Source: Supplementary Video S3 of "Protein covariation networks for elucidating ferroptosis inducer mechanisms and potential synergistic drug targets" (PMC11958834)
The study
The authors work on AX-53802, a compound found in a screen for inducers of ferroptosis (iron-dependent cell death with lipid peroxidation). They use many immunostained images of cultured human cells, network analysis and follow-up experiments to study how it acts. GPX4 is an enzyme that neutralises lipid peroxides.

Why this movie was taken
It follows GPX4 in living cells, to complement measurements on fixed, antibody-stained cells. HEK293 cells stably expressing GFP-tagged human GPX4 (cytoplasmic isoform; green) are treated with 1.6 µM AX-53802. The movie's description does not name the blue channel; in other videos of this paper blue is Hoechst, a nuclear stain. Green brightness differs from cell to cell. Single panel, 9 frames, no printed clock; the frame interval and the exact moment of drug addition relative to the first frame are not stated. Scale bar 10 µm. An untreated control is in a separate movie (Video S4).

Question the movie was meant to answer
Does the distribution of GFP-GPX4 within the cells change after AX-53802 is added, and if so, where and how soon?

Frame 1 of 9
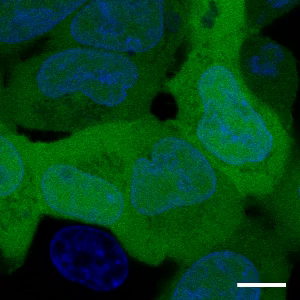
These HEK293 cells carry GFP-tagged cytoplasmic GPX4, a selenoenzyme that uses glutathione to reduce lipid hydroperoxides within membranes to harmless alcohols. When it fails, iron-driven peroxidation can spread through membranes and kill the cell by ferroptosis. The experiment asks whether AX-53802 changes where GPX4 resides, for instance by drawing it to membranes or into clusters. Localisation alone will not report its catalytic activity or lipid peroxidation.

For now GFP-GPX4 behaves as a mostly soluble protein, spread smoothly through the cytoplasm without obvious puncta. The exception is a barely visible line at each of two contacts of the cell with the oval nucleus, one with the lobed-nucleus cell and one with its outer neighbour, less than 10% above the cytoplasm beside it. GFP-GPX4 also fills the nuclei, probably because the fusion, at roughly 45–50 kDa, is small enough to pass slowly through nuclear pores. Mottled darker areas beside some nuclei are probably crowded with organelles that exclude it. Neighbouring cells differ about threefold in brightness, presumably reflecting expression level, so each cell is best compared with itself.

Most cells remain spread and in contact, with smoothly outlined nuclei, presumably marked by Hoechst. One nucleus lacks detectable GFP but has an ordinary DNA signal and a smooth outline, so its cell probably does not express the fusion. Because the time of drug addition is unstated, this is a starting state, not necessarily an untreated one.

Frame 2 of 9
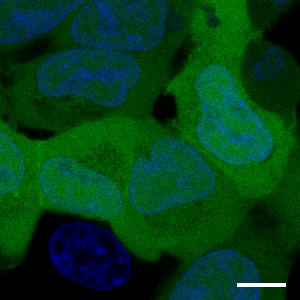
GFP-GPX4 may be starting to gather at the plasma membrane where cells touch. The two traces at the oval-nucleus cell's contacts, barely visible before, are now easier to follow as narrow lines about 10% above the neighbouring cytoplasm. GPX4 works on lipid peroxides within bilayers, and other work describes a cationic surface and a hydrophobic loop that dock it on membrane phospholipids (PMC10345155, PMC13232622), so drug binding or altered membrane lipids could plausibly lengthen its stay there. The lines are weak, though, and two overlapping cell edges or a small focus shift could also produce them; persistence and spread to free edges would favour recruitment.

Most of the enzyme remains soluble in cytoplasm and nuclei, without clear puncta, so any redistribution involves a small fraction. Cells stay spread and attached, with no swelling or rupture. The GFP-negative nucleus keeps its outline without collapsing, which fits a non-expressing cell better than a dying one.

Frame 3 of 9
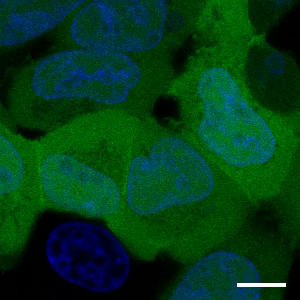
GFP-GPX4 enrichment at cell contacts now looks more like a real redistribution: the lines on both sides of the cell with the oval nucleus have persisted and become sharper and more continuous. The brightest cell also shows slightly brighter, irregular fringes at its margin beside the intercellular gaps and where it meets the dim rounded cell. A small pool of the enzyme is probably being held at or near the plasma membrane, through drug-altered GPX4 or changed membrane lipids. Overlapping membranes at contacts and ruffles or folds at the edges could still exaggerate it, since a continuous rim around free edges is not yet clear.

Most GPX4 stays diffuse in cytoplasm and nucleus, without obvious puncta, so neither compartment is visibly emptied. The cells remain attached without blebbing or rupture, so the shift precedes any visible death. The rounded cell's nuclear profile went from two patches to one small ring, more likely a different slice through its nucleus than chromatin collapse.

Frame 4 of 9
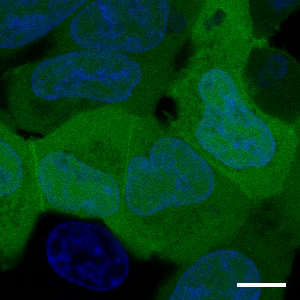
GFP-GPX4 enrichment strengthens at one cell contact and shows the first weak hints of it elsewhere. Between the oval-nucleus cell and its outer neighbour the line now runs nearly the whole junction, about 16% above the adjacent cytoplasm, and has tilted with it, so the enzyme follows the membrane as the cells shift. On the lobed-nucleus side it is no stronger than before. A very faint line may be starting along the border between the brightest and lobed-nucleus cells, and the dim rounded cell's free edge is slightly brighter than its own cytoplasm, though neither is secure yet. The brightest cell's marginal fringes have softened, which suggests they were partly ruffles rather than stable recruitment.

Most GPX4 is still diffuse in cytoplasm and nucleus. The brightest cell's GFP-poor patch, nearly lost one frame ago, is back in view. It carries a weak Hoechst signal, so it is probably a DNA-containing body or the edge of a nucleus moving through the focal plane, not a simple vacuole. The rounded cell's nuclear profile has changed again, supporting a shifting slice. A thin GFP-containing strand in the central gap is probably a cell protrusion, and this gap and the one above the outer contact are both narrowing. No cell is visibly swelling or rupturing.

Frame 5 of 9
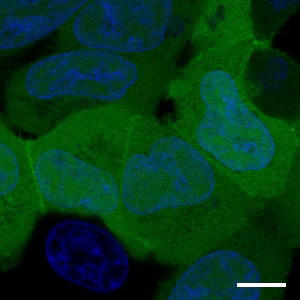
GFP-GPX4 enrichment at the cell periphery is now spreading to more sites, including a free edge, which strengthens the case for recruitment to the plasma membrane. The line between the oval-nucleus cell and its outer neighbour stands out more, over 20% above the cytoplasm beside it, and the line on the lobed-nucleus side curves along the membrane toward the central gap. A fainter line now marks the border between the brightest and lobed-nucleus cells. The brightest cell has also gained a thin line against the dim rounded cell and a stronger spot where its edge meets the open gap.

Most telling, the rounded cell's edge facing the open gap carries a thin rim about 1.3 times as bright as its own cytoplasm. With no second expressing cell evident beyond that edge, overlap of two cytoplasms explains it poorly, although a thin sheet from the brightest cell could still wrap around it. A mottled patch inside the rounded cell beside the brightest cell is probably folded membrane or a protrusion crossing it.

Probably a growing fraction of GPX4 is binding membrane lipids or membrane-associated partners; the frames cannot say which. The oval-nucleus cell's own free edge has no rim, and most enzyme is still soluble, without obvious nuclear depletion. The cells keep their shape and attachment, so this shift still comes before any visible lysis.

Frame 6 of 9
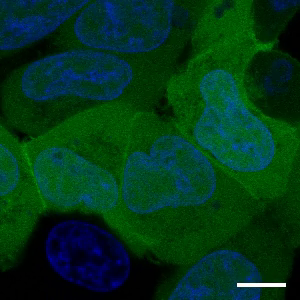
GFP-GPX4 keeps gaining on the cytoplasm at the cell contacts, while its pattern at the brightest cell's margin is being rearranged. The junction between the oval-nucleus cell and its outer neighbour is now about 25% brighter than the cytoplasm beside it, even as its upper end shifts, as expected for a pool held at the membrane. The line on the lobed-nucleus side is also slightly clearer. The thin lines around the dim rounded cell hold, both against the brightest cell and along the edge facing the open gap, so these earlier signs were not a passing flicker.

The brightest cell now has a brighter, uneven ridge along the narrow gap, and its spot at the open gap has widened into a strip about 4 µm long and 1.5 µm wide. That strip is too thick for a single membrane seen edge-on, so probably a protrusion or folded membranes squeezed between the two dim cells add to it.

The central gap is almost filled as neighbouring margins, mainly the brightest cell's, move into it, so these cells are still motile and intact. Most GPX4 remains diffuse, including in nuclei.

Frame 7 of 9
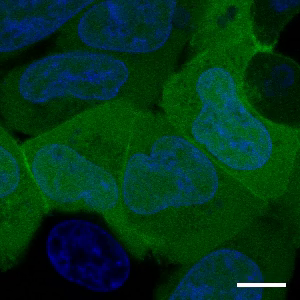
GFP-GPX4 continues to concentrate at the established contacts. Between the oval-nucleus cell and its outer neighbour the line is about 30% above the adjacent cytoplasm and strongest at its upper end. On the lobed-nucleus side it has also strengthened and can still be traced from beside the lobed nucleus to the central gap. At the dim rounded cell the rim along the free edge is growing against a fading cytoplasm, and the dim upper cell shows a thin rim beside the open gap. A membrane-associated pool therefore fits better than overlap alone, although sheets from bright neighbours and membrane tilt could still add to what is seen.

The brightest cell has pushed its margin about 1 µm toward the central gap, which is now nearly closed. Part of its uneven ridge has weakened as that edge advanced, so it was partly a ruffle or fold, but a thin line remains beside the narrow gap. The strip at the open gap has grown into a branched band about 8 µm long where cell edges converge, so local folding probably contributes there.

Most GPX4 remains diffuse in cytoplasm and nuclei, and the cells are intact and still motile.

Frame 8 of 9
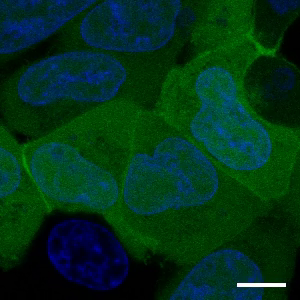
GFP-GPX4 enrichment is firming up at the membrane, at contacts and at stretches of probably free edge. The line between the oval-nucleus cell and its outer neighbour runs as a continuous curve about one-third brighter than the cytoplasm beside it, and the line on the lobed-nucleus side, about 20% above its surroundings, holds from the central gap downward.

At the open gap the branched band has sharpened, and one arm continues as a thin rim along the dim upper cell's edge. The dim rounded cell's edge across the same gap is now 1.5–1.9 times as bright as its own cytoplasm. With so little GFP in these cells, such rims suggest membrane-held enzyme, although a thin sheet from the brightest cell wrapping around them could look the same.

Another arm joins the ridge beside the narrow gap as a fine line crossing the bright territory. It is probably a border between two bright cells, or the edge of one overlapping sheet, so what has looked like a single brightest cell may be two.

The brightest cell has advanced about another 1 µm and closed most of what remained of the central gap. Its GFP-poor patches have shrunk to a faint remnant, probably by leaving the focal plane. Most GPX4 remains diffuse in cytoplasm and nuclei, with no visible lysis.

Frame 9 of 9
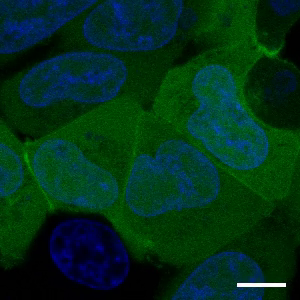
GFP-GPX4 ends the movie with a small pool still concentrated at the cell periphery. The line between the oval-nucleus cell and its outer neighbour has levelled off at about one-third above the cytoplasm beside it, strongest near its two ends. The line on the lobed-nucleus side is still gaining, at about 25%, and has become straighter from the central gap to beside the lobed nucleus. A fainter, steady line marks the brightest cell's border with the lobed-nucleus cell. This favours retention at the membrane, though two apposed membranes and their tilt still affect its visibility.

At the open gap the band forms a curved cap beneath the dim upper cell, and that cell's outer rim has weakened. The dim rounded cell keeps its rim, both against the brightest cell and along its free edge, while its cytoplasm has lost nearly half its starting brightness, against about a quarter in the dimmer spread cells. Part of its soluble pool may have moved to the membrane, but leakage or a change in shape or focal plane could also dim it. The brightest cell's advancing margin has smoothed without leaving a bright rim.

Most GPX4 remains diffuse, nuclei included, and no cell has lysed. The redistribution is therefore partial, strongest at contacts, and reaches free edges most clearly in dim cells; attributing it to AX-53802 requires the untreated control.

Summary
GPX4 uses glutathione to reduce lipid peroxides in membranes, yet it is largely a soluble enzyme, so it must reach membranes to act. At frame 1, GFP-GPX4 fills cytoplasm and nuclei, with only barely visible lines at two contacts of the oval-nucleus cell. These sharpen by frame 3. The contact with the outer neighbour then climbs steadily, from about 8% above the adjacent cytoplasm at frame 1 to 22% at frame 5 and 33% at frames 8–9, moving with the junction as a membrane-held pool would. The contact with the lobed-nucleus cell lags and reaches 25%. From frame 5 a fainter line marks the border between the brightest and lobed-nucleus cells, and the dim rounded cell gains a thin rim, free edge included. Signal at the open gap grows from a spot (frame 5) to a band about 8 µm long, probably helped by folded edges. Most enzyme stays diffuse while overall brightness falls by about a quarter. The gaps between expressing cells narrow from the start, the central one nearly closing by frame 7, and no cell lyses.

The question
The distribution does change: a small fraction of GFP-GPX4 becomes enriched at the cell periphery, most strongly where cells touch and also along the free edge of a dim cell. It is hinted at in frames 1–2, convincing at frame 3 and widespread by frame 5, without obvious emptying of nuclei or a rim on the bright cells' free edges. The untreated movie shows no comparable lines at the cell borders that can be followed and no rim on a dim cell's free edge, although it dims too. Its cells pull apart and offer few matching junctions, so it supports a drug effect without proving it. The authors' description places membrane translocation 5–10 min after addition; with no clock, the frames cannot check this.

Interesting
First, the rounded cell's free edge goes from no brighter than its cytoplasm to about 1.7 times as bright, whereas the brighter oval-nucleus cell's free edge gains no rim. Membrane sites for GPX4 may be limited in number, so they would show best where little soluble enzyme hides them; a sheet from the bright neighbour could mimic this. Confidence is moderate. A membrane dye, TIRF and cells sorted by expression would separate these.

Second, the strongest contact line itself dims by about 12%, while cytoplasm beside it loses about 30%. Bleaching probably explains much of the loss, since the control also dims, but even bleaching would not raise the line relative to cytoplasm; recruitment or slower exchange at the membrane would. Confidence is moderate. FRAP at contacts and a bleaching-matched control would test this.

Third, the brightest cell's nucleus develops a deeper waist as the margin beside it advances, and the oval nucleus is temporarily indented. Crowding or cytoskeletal force could deform them, as could a changing optical slice. I am fairly sure of the outlines, but not of the cause. Z-stacks with actin labelling and myosin inhibition, with and without drug, would help.

